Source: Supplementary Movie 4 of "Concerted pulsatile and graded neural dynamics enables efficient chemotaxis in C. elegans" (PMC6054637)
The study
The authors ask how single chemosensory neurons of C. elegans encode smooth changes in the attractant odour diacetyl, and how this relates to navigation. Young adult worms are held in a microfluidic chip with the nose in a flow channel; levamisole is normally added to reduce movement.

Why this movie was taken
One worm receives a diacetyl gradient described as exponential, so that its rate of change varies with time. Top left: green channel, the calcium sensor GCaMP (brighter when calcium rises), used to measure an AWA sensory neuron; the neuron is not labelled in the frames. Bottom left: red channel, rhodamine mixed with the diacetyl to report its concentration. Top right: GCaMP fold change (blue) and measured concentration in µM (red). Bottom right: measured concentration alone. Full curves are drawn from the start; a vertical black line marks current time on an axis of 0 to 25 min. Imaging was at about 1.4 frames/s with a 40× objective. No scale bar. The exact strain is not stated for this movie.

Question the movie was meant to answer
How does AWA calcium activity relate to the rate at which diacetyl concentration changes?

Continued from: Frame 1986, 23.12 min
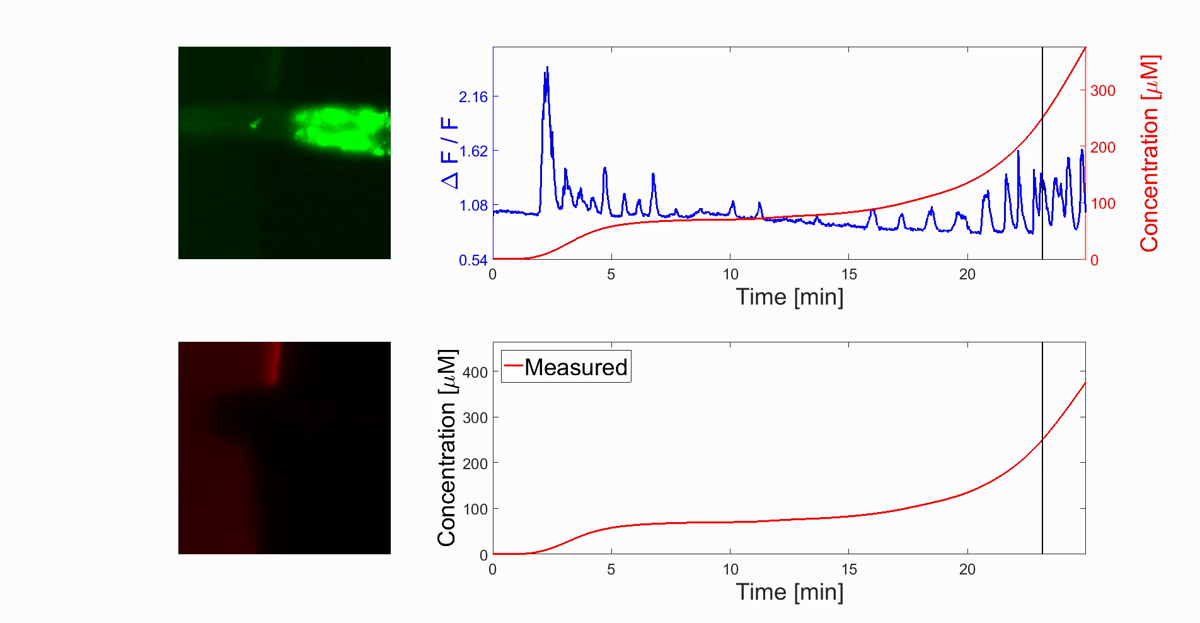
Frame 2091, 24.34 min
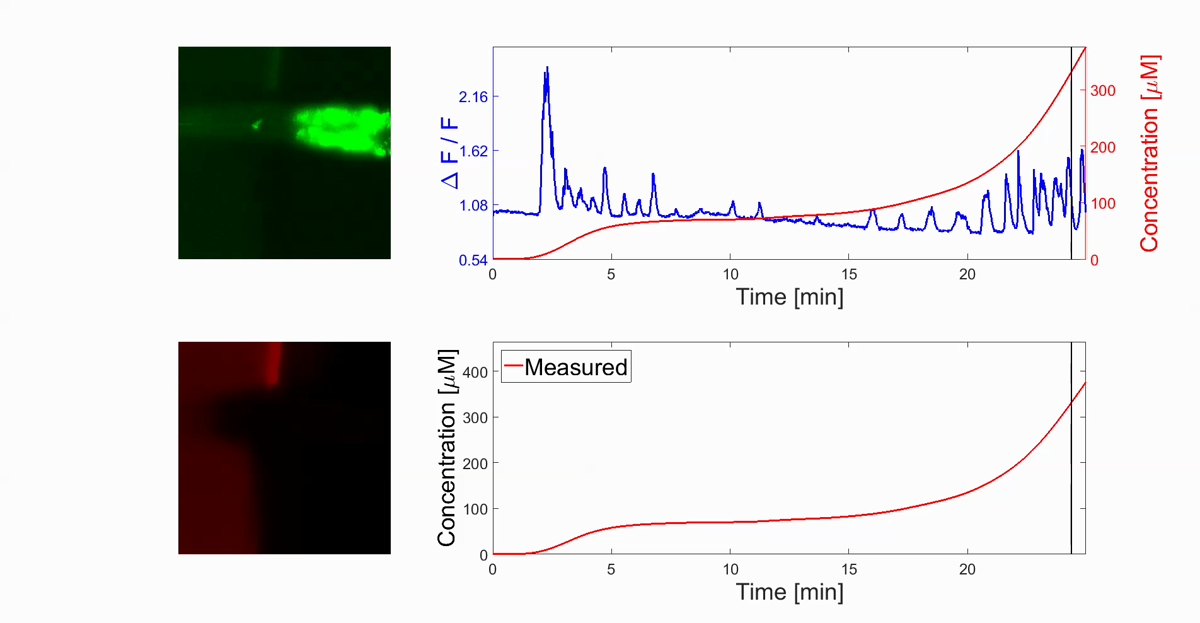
AWA keeps pulsing with only short rests, as diacetyl climbs from about 250 to 330 µM at roughly 65 µM per minute, the steepest average rise so far. After the 23.1 min pulse, GCaMP falls to about 0.9, peaks near 23.7 min at about 1.35, dips only to about 1.25 before a shoulder-like peak near 23.95 min, then falls to about 1.1 and rises to about 1.55 near 24.3 min. The soma and its process are still visible as that last pulse decays. Gaps run from about 38 s down to 13 to 20 s.

Stronger drive appears mainly as overlap between pulses, since none is taller than the one at 22.15 min. Probably excitation returns before calcium clearance and channel recovery are complete. GCaMP's slow decay could add to the overlap.

The rhythm itself has hardly quickened: the mean gap is about 24 s against 29 s in the previous interval, and no shorter if the 23.95 min peak belongs to the pulse before it. Absolute slope has meanwhile risen by about a third, while fractional rise stays near 22 to 23% per minute, so a nearly steady rhythm suits fractional sensing at least as well as absolute slope. Responsiveness above 300 µM also argues that sustained odour has not saturated the pathway.

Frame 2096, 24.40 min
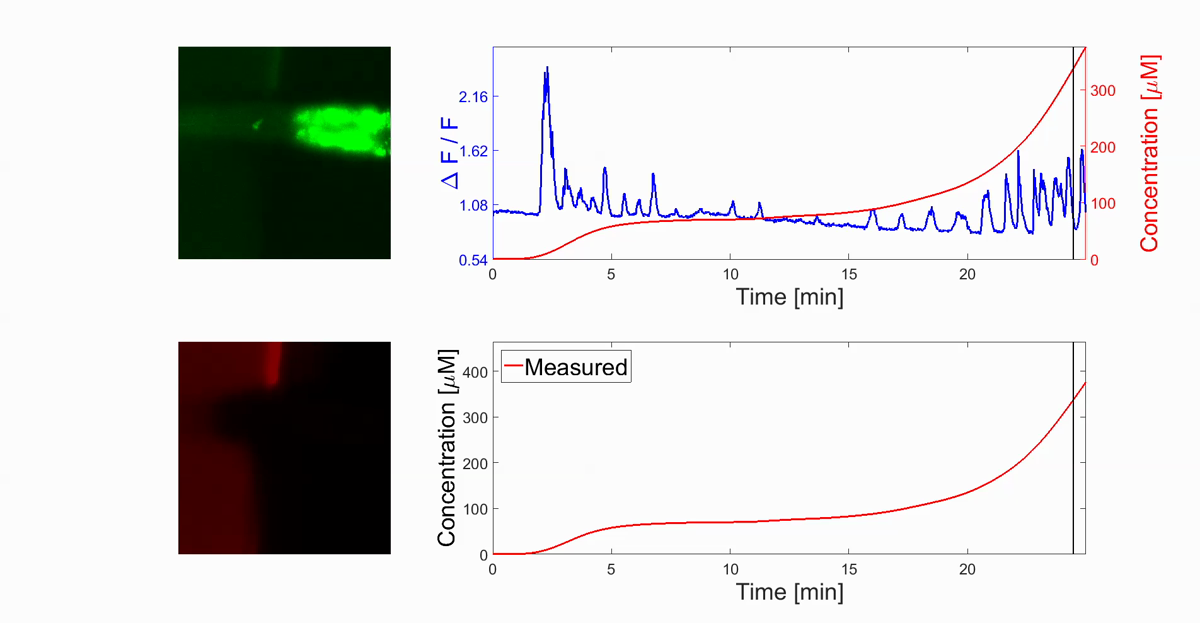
AWA is ending its latest calcium pulse: over about 4 s, GCaMP runs down the steep falling side of the 24.3 min peak. The soma loses about a quarter of its brightness over the surrounding tissue but remains visible, while its process toward the nose fades to barely detectable. Diacetyl meanwhile rises by only about 4 µM, to nearly 340 µM, with no pause in its climb.

The fall therefore comes from the neuron's own shutdown or its circuit rather than from weaker odour drive. Probably calcium entry has largely stopped as channels inactivate or the membrane repolarises, while pumps clear what entered. GCaMP unbinds calcium slowly, so the real calcium drop may be faster than it looks.

Even at this steep odour rise, AWA still terminates individual pulses rapidly instead of holding a sustained plateau. That fits separate regenerative events, but so short an interval adds nothing new on whether pulse rate follows absolute or fractional change.

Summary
AWA detects diacetyl at the nose. From other work, ODR-10 and G-protein signalling open TRPV channels, and voltage-gated calcium entry follows; AWA can fire calcium action potentials (PMC9120479). Here excitation appears as separate GCaMP pulses on a smooth odour rise, probably cycles of excitation, shutdown and recovery, and the larger pulses light the dendrite and a probable axon as well as the soma.

AWA rested until about 2 min, then fired its largest pulse (nearly 2.5-fold) with under 10 µM measured. It adapted within tens of seconds while odour was still rising, then fired smaller pulses, mostly 30 to 50 s apart, until 6.8 min. As diacetyl flattened near 70 µM, pulsing became sparse and weak (about 8 to 15 min). It returned as the rise quickened: pulses about 70 s apart from 16 to 20 min, larger pulses from 20.8 min, a 1.6-fold pulse near 22.15 min, and then partly overlapping pulses with gaps of 13 to 41 s until the movie ends. The plot shows one more, about 1.6-fold, near 24.8 min, after the last frame.

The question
The movie answers this partly. AWA activity follows odour change rather than concentration: the neuron is nearly silent at 8.21 min despite about 70 µM, far above the level at its first pulse. Pulsing resumes by 17.47 min and becomes larger and denser around 21.84 to 24.40 min as the rise steepens. The relation is not a simple readout of slope, absolute or fractional: AWA fired every 30 to 50 s at 5.5 to 6.8 min on 3 to 6 µM per minute (4 to 9% of background), but only every 70 s at 16 to 20 min on 7 to 17 µM per minute (8 to 13%). The first pulse, the largest, came when fractional rise was steepest, about 170% per minute. From 22 min fractional rise held near 22 to 23% while absolute slope grew by about two thirds, and pulse spacing showed no clear trend. A rate response filtered by adaptation fits best. In the same study's movie of another worm on a steady linear ramp, pulses also became sparser with time, which absolute slope alone does not predict; falling fractional change or accumulating adaptation would. One worm cannot separate those two.

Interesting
1. AWA's excitability depends on its history: slopes of 11 to 15 µM per minute gave pulses about 30 s apart near 4.5 min, but about 70 s near 19 min. Fractional sensing could explain that pair, but not the brisk pulsing at 5.5 to 6.8 min, so lasting desensitisation probably contributes. In other work, diacetyl-activated ODR-10 is removed from AWA cilia, contributing to adaptation to repeated exposure (PMC11593760). I am fairly sure of the difference, not its cause. Repeating identical linear ramps after different exposure times, at matched backgrounds, would separate them.

2. AWA pulses overlap under strong drive yet each still ends quickly, which suggests a relative rather than absolute refractory period. I am moderately sure, since slow GCaMP decay also blurs pulses. In the study's movie of both AWA cells, about half of the pulses coincide, roughly twice the chance level, so timing seems partly shared and partly private to each cell. Voltage recording during ramps, and calcium-channel (*egl-19*) or synaptic-release (*unc-13*) mutants, would test channel against circuit origins.

3. The tissue behind AWA, probably gut, brightens steadily between 0.00 and 24.40 min, while AWA's baseline falls from 1.0 to about 0.8. The head tissue around AWA dims as well, and the resting soma keeps about nine tenths of its contrast against it, so bleaching or focus explains the baseline better than lower resting calcium. The empty background is unchanged, so display scaling is not the cause. The gut also brightens in the linear-ramp worm. Autofluorescence rising under light is a guess; undiluted diacetyl vapour did not raise gut autofluorescence in other work (PMC10499889), which argues against the odour. I am sure of the trends, unsure of the gut's cause. Odour-free imaging, worms without GCaMP and a calcium-insensitive reference would help.

